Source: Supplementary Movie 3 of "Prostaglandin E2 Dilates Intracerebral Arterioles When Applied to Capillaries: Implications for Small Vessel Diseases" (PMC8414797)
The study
The authors apply prostaglandin E2 (PGE2) to brain capillaries and measure the diameter of the arteriole feeding them, in isolated mouse vessels and in living mice, including a mouse model of cerebral small vessel disease (SVD; TgNotch3 R169C, a CADASIL model).

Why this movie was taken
It compares a vessel preparation from an SVD mouse without (left, unlabelled) and with (right, "+HB-EGF") 30 ng/ml HB-EGF, an EGF receptor ligand, in the bath. The preparation is an isolated brain arteriole with its capillaries attached, cannulated and pressurised to 40 mmHg, filmed by CCD camera without fluorescence. 1 µM PGE2 is puffed from a micropipette onto the capillary ends (20 s in the methods). Cyan boxes 1 and 2 are the diameter recording zones: zone 1 where the capillary tree leaves the arteriole, zone 2 located 250 µm upstream. The red and green lines in the boxes appear to be edge-detection markers; the paper does not explain the colours. Diameter was acquired at 15 Hz; movie playback speed, puff time and scale bar are not given.

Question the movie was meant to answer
Does the arteriole's diameter change when PGE2 is applied to the capillaries of an SVD preparation, and does HB-EGF alter that response at either zone?

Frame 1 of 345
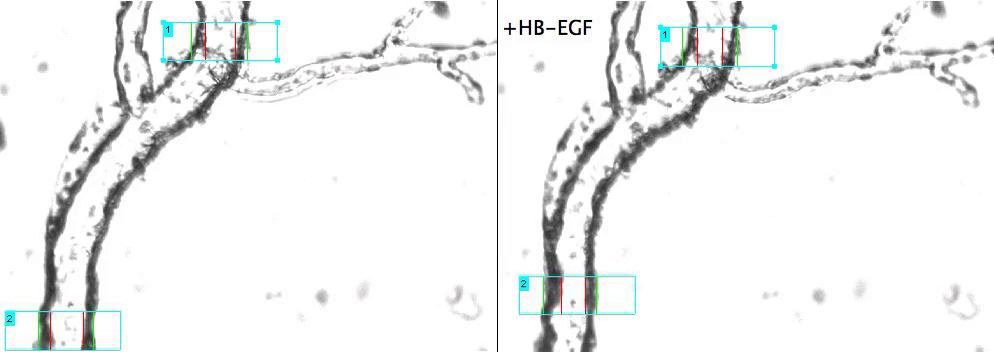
This preparation is a brain arteriole running up to a branch point, with thin-walled capillaries still attached. Smooth muscle forms the thick dark arteriolar wall, while endothelium lines the arteriole and continues into the capillaries, whose pericytes cannot be resolved here. Pressure stretches the muscle, which normally answers by contracting (myogenic tone). In other work, stimulated capillary endothelium sends a hyperpolarising signal upstream through Kir2.1 channels and gap junctions, relaxing that muscle to bring in more blood. Puffing PGE2 onto the capillaries tests whether such a message reaches the arteriole: zone 1 reports its arrival at the junction, zone 2 its spread upstream.

In CADASIL mice, earlier studies found weakened tone, linked to impaired HB-EGF/EGFR signalling and excess Kv1 channels in the muscle, and failing capillary Kir2.1 signalling.

Matching branches suggest the same preparation in both panels. With HB-EGF, the arteriole already appears more contracted: its lumen is roughly a quarter narrower at zone 2 and somewhat less so at zone 1, with a thicker wall upstream. That fits restored tone, although zone 2 is not placed identically in the two panels. No pipette or PGE2 response is evident, so this is probably the pre-stimulus baseline.

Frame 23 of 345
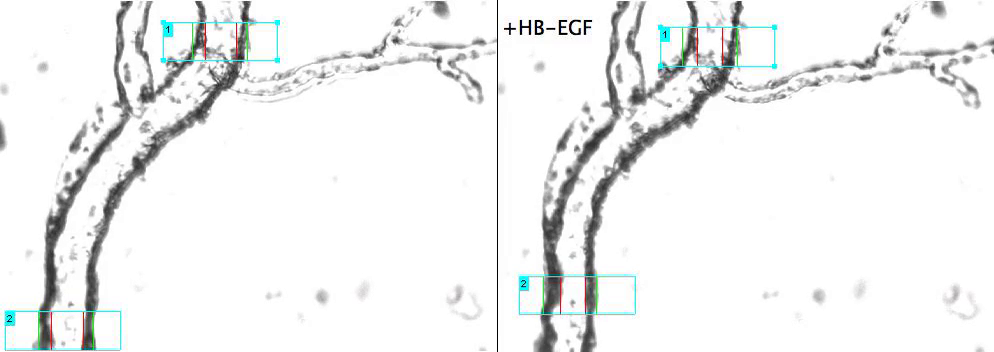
Both arterioles hold a steady diameter, so their smooth muscle is keeping whatever tone it had: at the junction and upstream, the wall edges shift by no more than the small jitter of the edge tracking. The capillary branches also keep their shape and calibre. A brief softening of their outline in the untreated preparation reverses, which fits a focus or vessel wobble rather than pericyte contraction.

The narrower lumen with HB-EGF also persists, so it is a sustained difference in resting tone and not a passing contraction caught in the first frame. That gives the treated muscle more room to relax if a dilating signal arrives. No pipette or puff is visible, so this is probably still baseline. The stillness says nothing yet about whether capillary PGE2 signalling works in either condition.

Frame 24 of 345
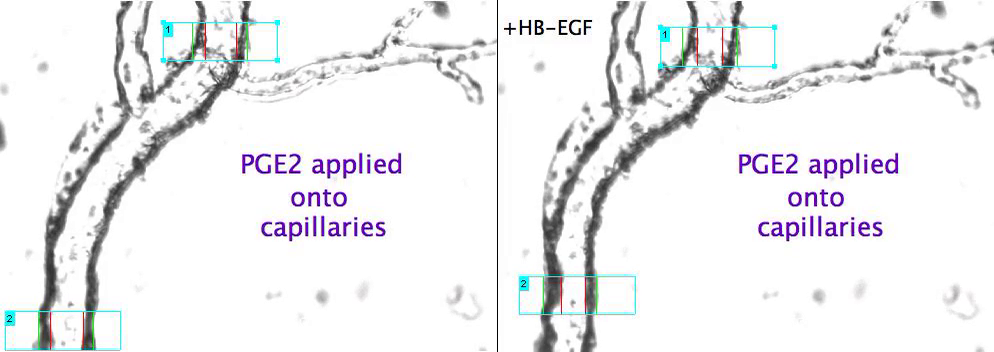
Capillary endothelium is now being exposed to PGE2, according to the caption that appears in both panels, but the arteriolar muscle has not yet responded. Wall edges and lumen at the junction and upstream match the previous frame with and without HB-EGF, and the capillaries keep their calibre. This supports reading the earlier frames as baseline, with the treated arteriole starting from a narrower lumen.

PGE2 probably acts first on prostanoid receptors in the capillary wall, and any effect on the arteriole must then travel back along the endothelium. The direction of a response will be informative: in other work, PGE2 put directly on brain arterioles constricts them through EP1 receptors. Dilation here would therefore favour a relayed capillary signal, whereas constriction could mean PGE2 spilled onto the muscle. No response one frame after the caption is too early to count as failed signalling.

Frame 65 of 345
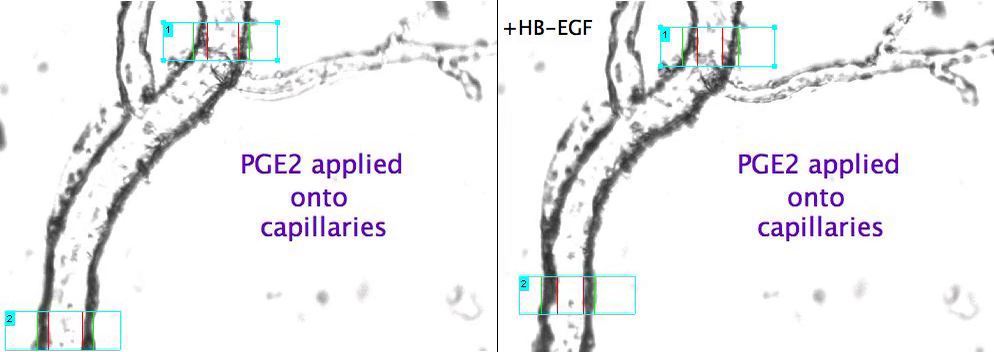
The arteriolar muscle has begun to relax in both preparations. From about frame 50 the lumen between the two zones widens smoothly: by frame 65 it has gained roughly 10 to 15% with HB-EGF and roughly 10% without, more at the bend of the untreated arteriole. The tracked lumen at zone 2 gains less, about 8% with HB-EGF and 4% without. The delay after the caption and the widening along a long stretch of wall fit a dilating signal relayed from the capillaries, and no constriction appears, so there is no sign of PGE2 spilling onto the muscle.

The junction gains at most a few percent, so I cannot see the signal arrive there first. Hyperpolarisation can spread through coupled endothelium faster than muscle relaxes, so the site nearest the capillaries need not visibly lead. The response without HB-EGF suggests that the diseased capillaries can still send a message.

The untreated capillaries fade for a single frame soon after the caption and return with the same branching. They bob continually, so this is focus or movement and not evidence of pericyte contraction.

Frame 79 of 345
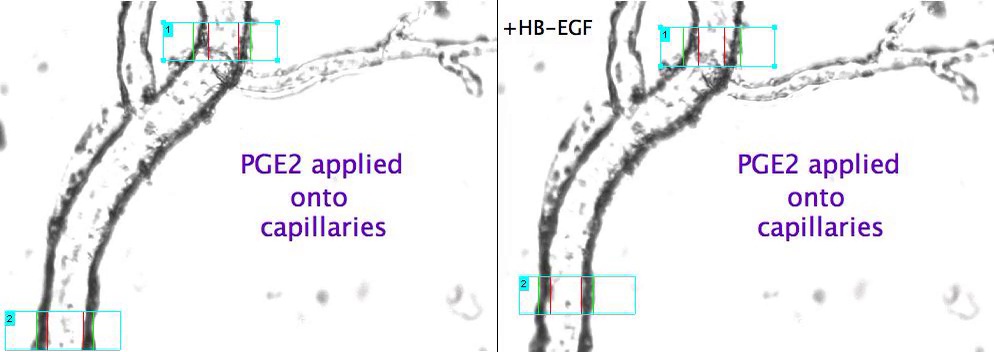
Both arterioles are now clearly dilating, and the one with HB-EGF is relaxing faster. With HB-EGF the lumen is about a quarter wider than before PGE2 at zone 2 and just upstream of the capillary take-off, and about a third wider between them. The outer diameter grows less, which fits a relaxing wall thinning as pressure stretches it. The tracked gain at zone 2 may be slightly overstated, because a faint strip of wall now lies inside the marker.

The untreated arteriole also relaxes: its lumen is now about 9 to 13% wider along most of its length, about a third wider at the bend, and roughly a tenth wider at zone 2. It began wider, so it had less tone to lose. Capillary PGE2 therefore reaches muscle in both conditions. HB-EGF may enlarge the response by restoring tone, by strengthening the relayed signal, or both; this interval cannot separate them.

Zone 1 itself still changes little in either preparation. The wall just upstream of it widens at nearly the same time as zone 2, so I cannot trace a wave from the capillaries.

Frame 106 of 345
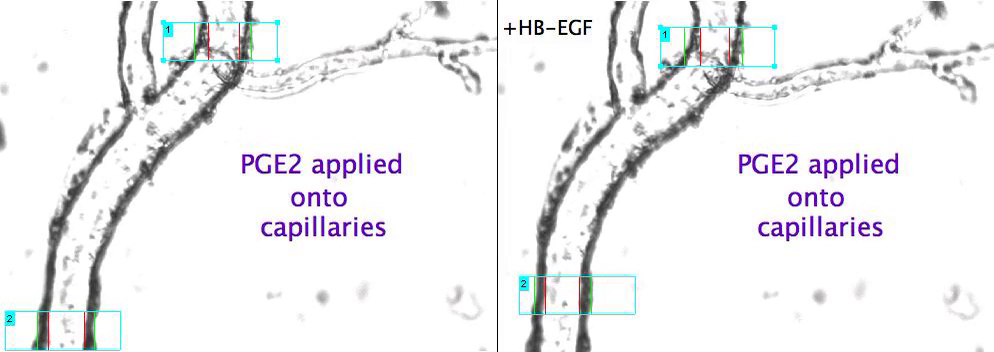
With HB-EGF, the arteriolar muscle keeps relaxing and then slows toward a plateau. The lumen gains another tenth or so at zone 2 and between the zones, reaching roughly 40% above its starting width at zone 2, while the outer diameter grows much less. The tracked lumen at zone 1 also widens by about a tenth, but its marker sits on folds at the capillary mouth and jumps between them; the wall just beyond zone 1 widens only 3 to 4%. Muscle at the junction had little tone to lose, which may explain why it responds least. Shared relaxation along the vessel supports a dilating signal relayed through coupled endothelium.

The untreated arteriole has already reached most of its dilation and gains only a few percent more. It stays about 10 to 14% wider than before PGE2 along most of its length, and more at the bend.

The treated lumen now approaches the untreated one. Since the two began at different widths and are ending close together, the larger response with HB-EGF looks at least partly like extra starting tone being given up. A stronger relayed signal remains possible.

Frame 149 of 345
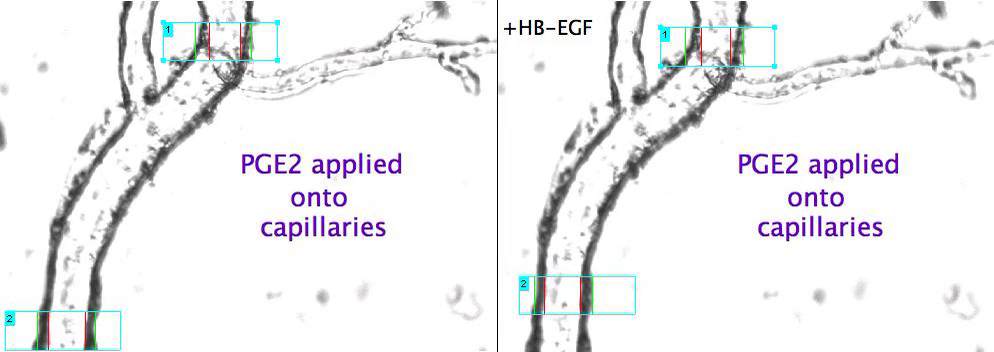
With HB-EGF, the arteriolar muscle is close to full relaxation for this stimulus: the lumen at zone 2 gains only about another 5% and the rest of the arteriole a few percent. The widening has been sustained, so it was not a brief fluctuation. PGE2 may still be acting on the capillaries, keeping the endothelium and its coupled muscle hyperpolarised, or the muscle may be slow to rebuild tone. Without a time scale or a visible end to the puff, these cannot be separated.

The untreated arteriole holds its smaller dilation, still about 12 to 14% above its starting lumen along most of its length. Its images repeat in pairs through this interval, so its clip is running at about half speed and cannot be timed against the treated one.

The two lumens are now nearly equal between the zones. Muscle with and without HB-EGF has relaxed to a similar width from different starting points, as expected if both approach a common limit set by the passive wall. No maximal diameter is shown, so that limit is a guess. The capillaries bob slightly, with no clear change in calibre.

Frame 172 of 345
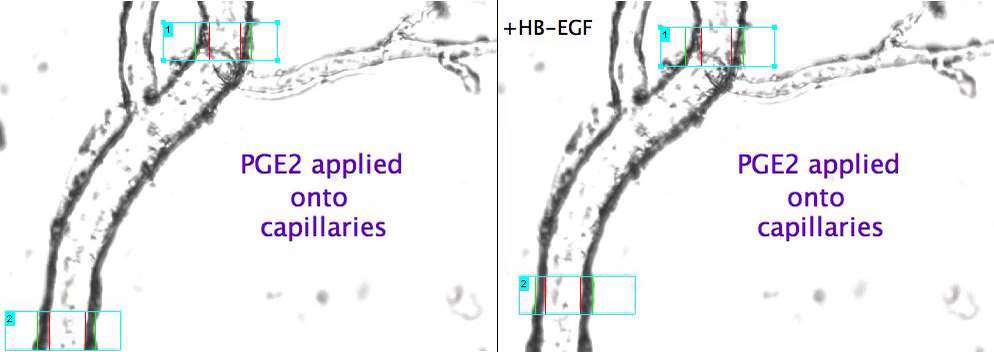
The arteriolar muscle stays relaxed in both preparations and has not begun to rebuild tone. With HB-EGF the lumen changes by no more than a percent or two from zone 2 to just beyond the junction. Muscle all along the vessel holds its dilation together, with no site recontracting first. This fits a dilating influence still shared along the wall, probably through coupled endothelium, although slow recovery of the muscle after the signal has faded would look the same. The hold also argues against spontaneous vasomotion, in which the diameter would be expected to rise and fall.

The untreated arteriole likewise keeps the dilation it gained earlier, smaller in proportion but ending at a similar lumen. Its images still repeat in pairs, so its stillness covers less real time than it seems. Its capillaries bob as they did before PGE2, without a clear change in calibre. Whether either muscle can contract back to its starting width, showing that the relaxation is reversible, remains to be seen.

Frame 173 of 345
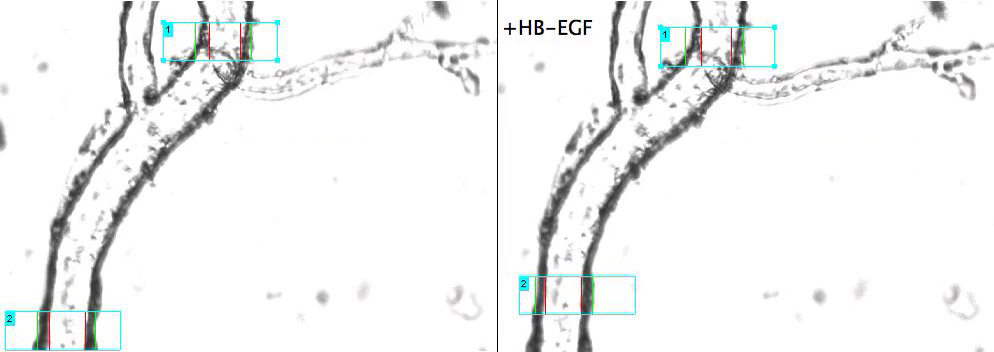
The PGE2 puff has probably just ended, because the caption disappears from both panels, but the arteriolar muscle has not yet reacted. Both arterioles stay dilated. With HB-EGF the lumen is still roughly 40 to 50% above its starting width at zone 2; without it, about 12 to 15% along most of the vessel and more at the bend. PGE2 on the capillaries was therefore followed by dilation in both conditions, larger with HB-EGF because that arteriole started narrower and reached about the same width.

Capillary outlines shift slightly as the caption goes, but they bob like this throughout, so this is not a sign of the pipette flow stopping.

If the caption marks the 20 s puff, each frame of the treated clip represents about 0.13 s. Its relaxation then became evident about 4 to 5 s after PGE2 onset, was half complete by about 7 s and neared its plateau by about 11 s, consistent with receptor signalling followed by a relayed signal and slow muscle relaxation. The untreated clip repeats images during the later part of the caption, so this clock does not fit it. One frame is too short to show washout.

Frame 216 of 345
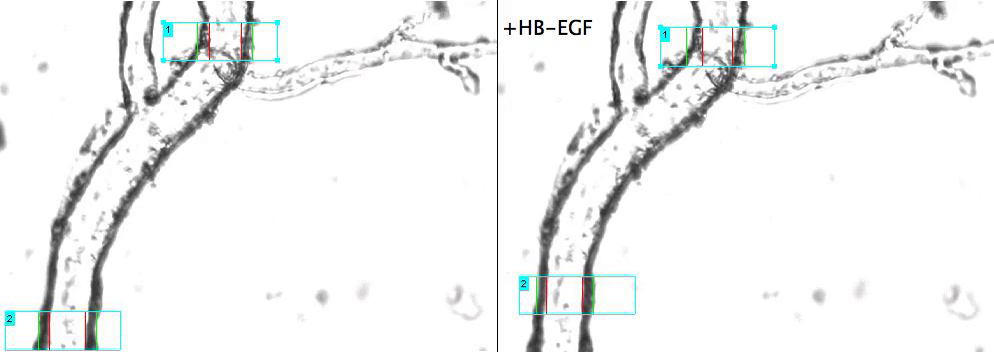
Both arterioles stay relaxed after the PGE2 caption has gone. With HB-EGF the lumen keeps its dilated width at zone 2 and all along the vessel toward the junction, with any shift within a percent or two. If the caption marks the 20 s puff, this hold covers roughly 6 s, so the relaxation outlasts the stimulus without yet proving reversible. PGE2 probably lingers around the capillaries or on their receptors, because the bath must carry it away. A downstream messenger such as cAMP could also keep the relayed signal going, and muscle rebuilds tone slowly once calcium entry resumes.

The untreated arteriole holds its own dilation just as steadily, about 13 to 15% along most of its length, and shows no rebound constriction. Its images no longer repeat, so this steadiness is genuine and not an effect of slowed playback. That the smaller response also persists suggests that the dilating signal lasts in the diseased vessel too. Its capillaries keep bobbing at about the same pace, with the same calibre, which favours movement over an effect of the puff ending.

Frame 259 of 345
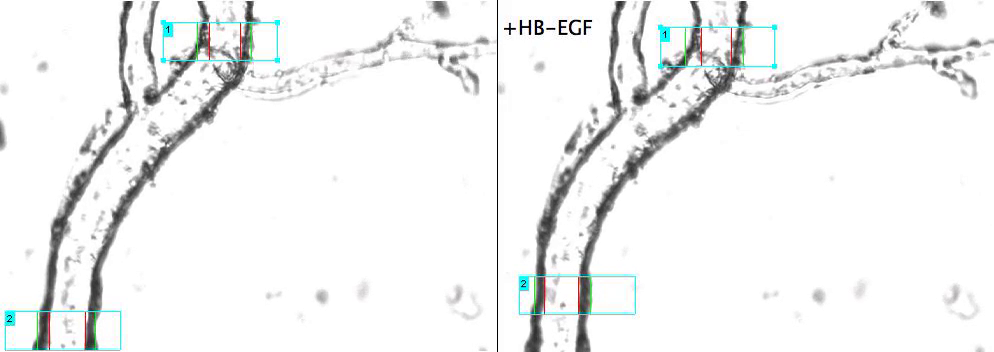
With HB-EGF, the arteriolar muscle is starting to rebuild tone. From about frame 240 the lumen narrows smoothly, by about 6% at zone 2 and by about 4 to 6% between zone 2 and the capillary take-off. The outer diameter changes less, which mirrors the earlier relaxation and fits a wall thickening as its muscle shortens. The tracked lumen at zone 1 holds, but the wall just beyond it has begun to come in by 2 to 3%, so recovery is not confined to one site. If the caption marks the 20 s puff, this begins roughly 9 s after it ended, as might be expected if PGE2 is washing off the capillaries and the hyperpolarising influence is fading. Most of the dilation remains, so reversibility is suggested but not shown.

The untreated arteriole still holds its dilation, within about a percent. Its clip was slowed earlier, so it cannot be said to recover later in real time. Its capillaries fade out for a frame or two on two occasions and come back with the same calibre, again fitting focus or movement.

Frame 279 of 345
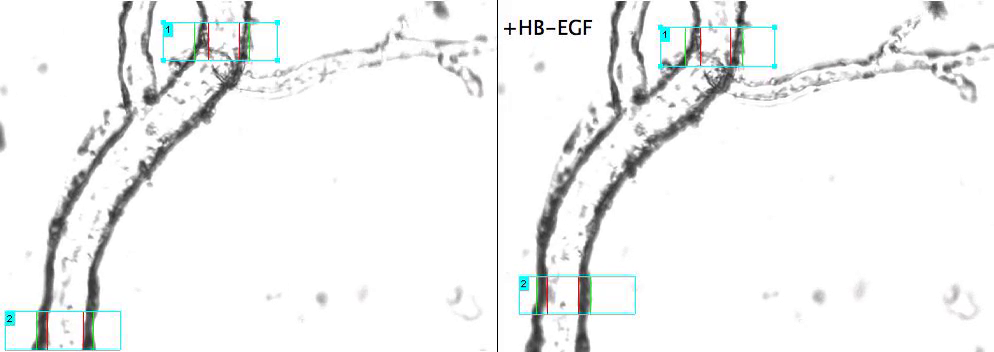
With HB-EGF, the arteriolar muscle continues to rebuild tone along the whole stretch from zone 2 to just upstream of the capillary take-off. The lumen narrows by another 5 to 8% at each of these sites, steadily, so this is active recontraction and not jitter. About three quarters of the dilation at zone 2 and between the zones still remains. Tracked zone 1 keeps its width, and the wall just beyond it moves by only about a percent. If the caption marks the 20 s puff, this is roughly 14 s after it ended. Recovery is slower than the dilation was, as expected if PGE2 and its downstream messengers fade gradually and the muscle must depolarise and readmit calcium.

The untreated arteriole now begins to recover as well. From about frame 274 its lumen narrows by about 5% near the capillary take-off and at the bend, and less toward zone 2, where the tracked lumen has barely moved. The capillaries fade deeply over the same frames and the image shifts slightly, so a disturbance of the preparation may have sharpened this onset. The narrowing is graded along the wall, however, which a sideways shift alone would not produce.

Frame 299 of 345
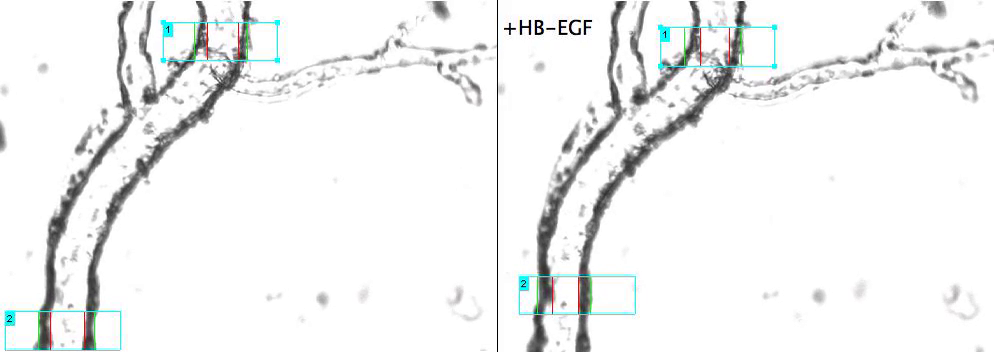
With HB-EGF, the arteriolar muscle is roughly halfway back to its starting tone. The tracked lumen at zone 2 narrows by nearly a fifth, but much of that is one marker moving onto the faint inner strip of wall, now darker and counted as wall. The wall just beside zone 2 narrows by only about 6% and is still about 23% wider than before PGE2; the stretch between the zones is still 30 to 35% wider. As PGE2's influence fades, the muscle probably depolarises, readmits calcium and shortens, thickening the wall. If the caption marks the 20 s puff, this is roughly 17 s after it ended. Just upstream of the capillary take-off the lumen is recovering in step, so recovery is shared along the arteriole; only the small change at zone 1 is hard to read.

The untreated arteriole recovers quickly in this interval. Its lumen is back at its starting width near the capillary take-off, within about 5% upstream, and still about a fifth wider at the bend. Both responses are therefore reversing, which makes them hard to dismiss as drift.

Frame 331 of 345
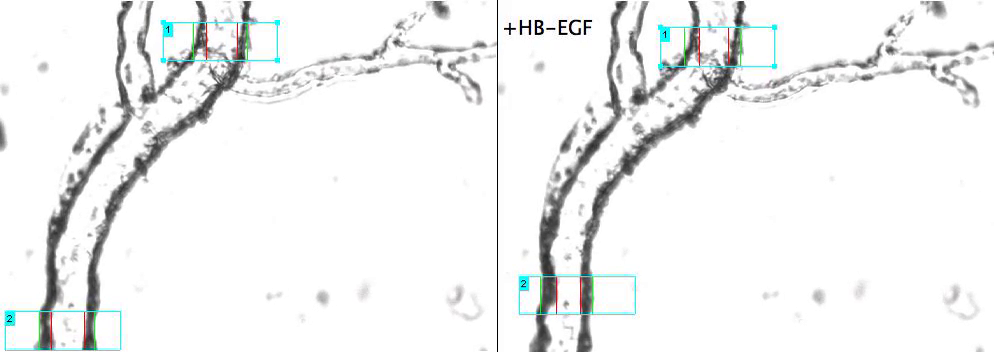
With HB-EGF, the arteriolar muscle rebuilds much of its remaining tone. The lumen beside zone 2 goes from about 23% to about 7% above its starting width, and the stretch between the zones from about a third to about 15%. The tracked lumen within zone 2 narrows by another 8% to its pre-PGE2 value, somewhat ahead of its neighbours because the marker already counted the inner strip as wall. The return is gradual and steady, which fits muscle approaching the tone set by pressure and EGFR signalling as PGE2's influence fades, about 21 s after the puff if the caption marks it. Just upstream of the capillary take-off the lumen is down to about 6% above baseline, so muscle near the capillaries recovers too. Tracked zone 1 still reads wide, but the wall just beyond it has come back by about two thirds.

The untreated arteriole has essentially recovered, within about 2% of its starting lumen along most of its length and a few percent more at the bend. Its dilation was therefore a reversible response, smaller than the treated one.

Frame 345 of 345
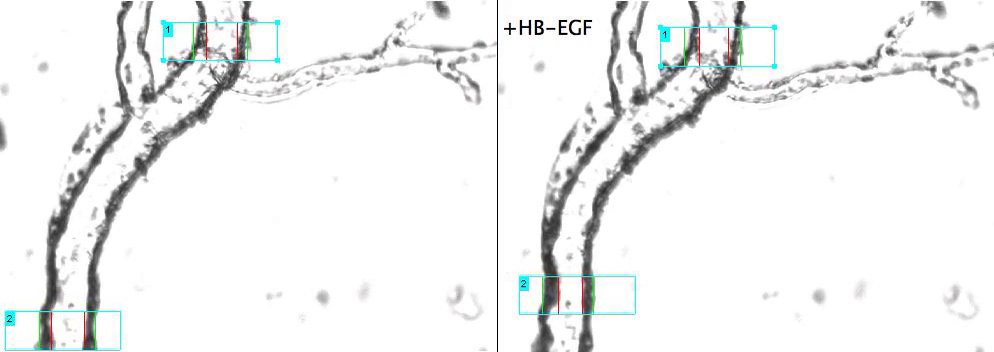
With HB-EGF, the arteriolar muscle is still finishing its return: the lumen between the zones narrows by another 5 to 8%, ending about 5 to 12% above its starting width, while zone 2 and the wall just upstream of the capillary take-off are within about 3% of theirs. The dilation was therefore reversible, about 23 s after the puff if the caption marks it. Tracked zone 1 ends wide, but its marker is unreliable there; the wall just beyond it is within about 3% of baseline.

The untreated arteriole rests at its starting lumen, apart from a small residue at the bend. Overall, capillary PGE2 was followed by reversible arteriolar dilation in both conditions, about three times larger with HB-EGF over most of the vessel. Both reached nearly the same width, so most of the difference lies in the tone from which each started. Some capillary-to-arteriole signal therefore survives in the diseased vessel; the movie cannot say whether HB-EGF also strengthened it. Pre-constricting the untreated muscle by another route would test that, and one pair of recordings cannot show how consistent the effect is.

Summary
Pressure stretches arteriolar smooth muscle, which contracts to create tone; capillary endothelium can oppose that tone by relaying a dilating signal upstream. Times assume the caption (frames 24–172) marks the 20 s puff, about 0.13 s per frame, and apply to the treated clip only: the untreated clip repeats its images in pairs over about frames 98–172.

At baseline, the HB-EGF-treated arteriole had a lumen narrower by roughly a quarter at zone 2 and a sixth at zone 1, consistent with restored tone. Both arterioles began to dilate at about frame 50. With HB-EGF the lumen neared its plateau by frame 106 (11 s after onset) and by frame 172 was roughly 40–50% wider at zone 2 and up to about 70% wider at the bend. It began to narrow at about frame 240 (9 s after the puff), was half recovered near frame 300 (17 s) and ended within about 3–12% of baseline.

The untreated arteriole also dilated, by about 12–15% along most of its length and about 40% at the bend. It held this until about frame 274 and was back near baseline by frame 331.

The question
The movie answers this partly. Without HB-EGF, capillary PGE2 was followed by a modest, reversible dilation: about a tenth at zone 2 and 3–7% at zone 1 (frames 1, 172, 345). With HB-EGF the dilation was about three times larger at zone 2 and also reversible. At zone 1 the tracked lumen gained about 17%, but its marker sits on folds at the capillary mouth; the wall just beyond gained about 9%, similar to the 7% without HB-EGF, and largely came back.

Both arterioles dilated to nearly the same width at every matched site, so most of the difference lies in starting tone. HB-EGF may also have repaired capillary signalling, as reported in CADASIL mice for Kir2.1-dependent responses (PMC10671586), but this movie does not show that. It lacks a maximal diameter, a visible pipette, a vehicle puff and replicates, and the zone 2 boxes are placed differently. In the paper's Movie 1, an arteriole without the HB-EGF comparison widened from about 15 to 20 µm and recovered about 15 s after its stimulus, a similar shape of response.

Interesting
The untreated, diseased arteriole still responds, with a smooth rise, plateau and return (frames 50, 172, 331). Some capillary signal probably survives and meets muscle with little tone. Fairly confident of the dilation; less so that its cause is PGE2, since a vehicle puff is missing. Pre-constricting the muscle, with vehicle puffs as controls, would test this.

The dilation is uneven: largest at the bend between the zones and smallest at the junction, in both conditions. Muscle may hold tone patchily in CADASIL, although vessel tilt or straightening could exaggerate the bend. Moderate confidence. Three-dimensional imaging of labelled muscle with calcium reporters, compared with healthy vessels, would test it.

The untreated arteriole's recovery starts abruptly as its capillaries fade and the image shifts slightly (frames 274–279). A disturbance or flow change may have hastened washout of PGE2. Low confidence. Recordings with a flow marker in the bath would show this.

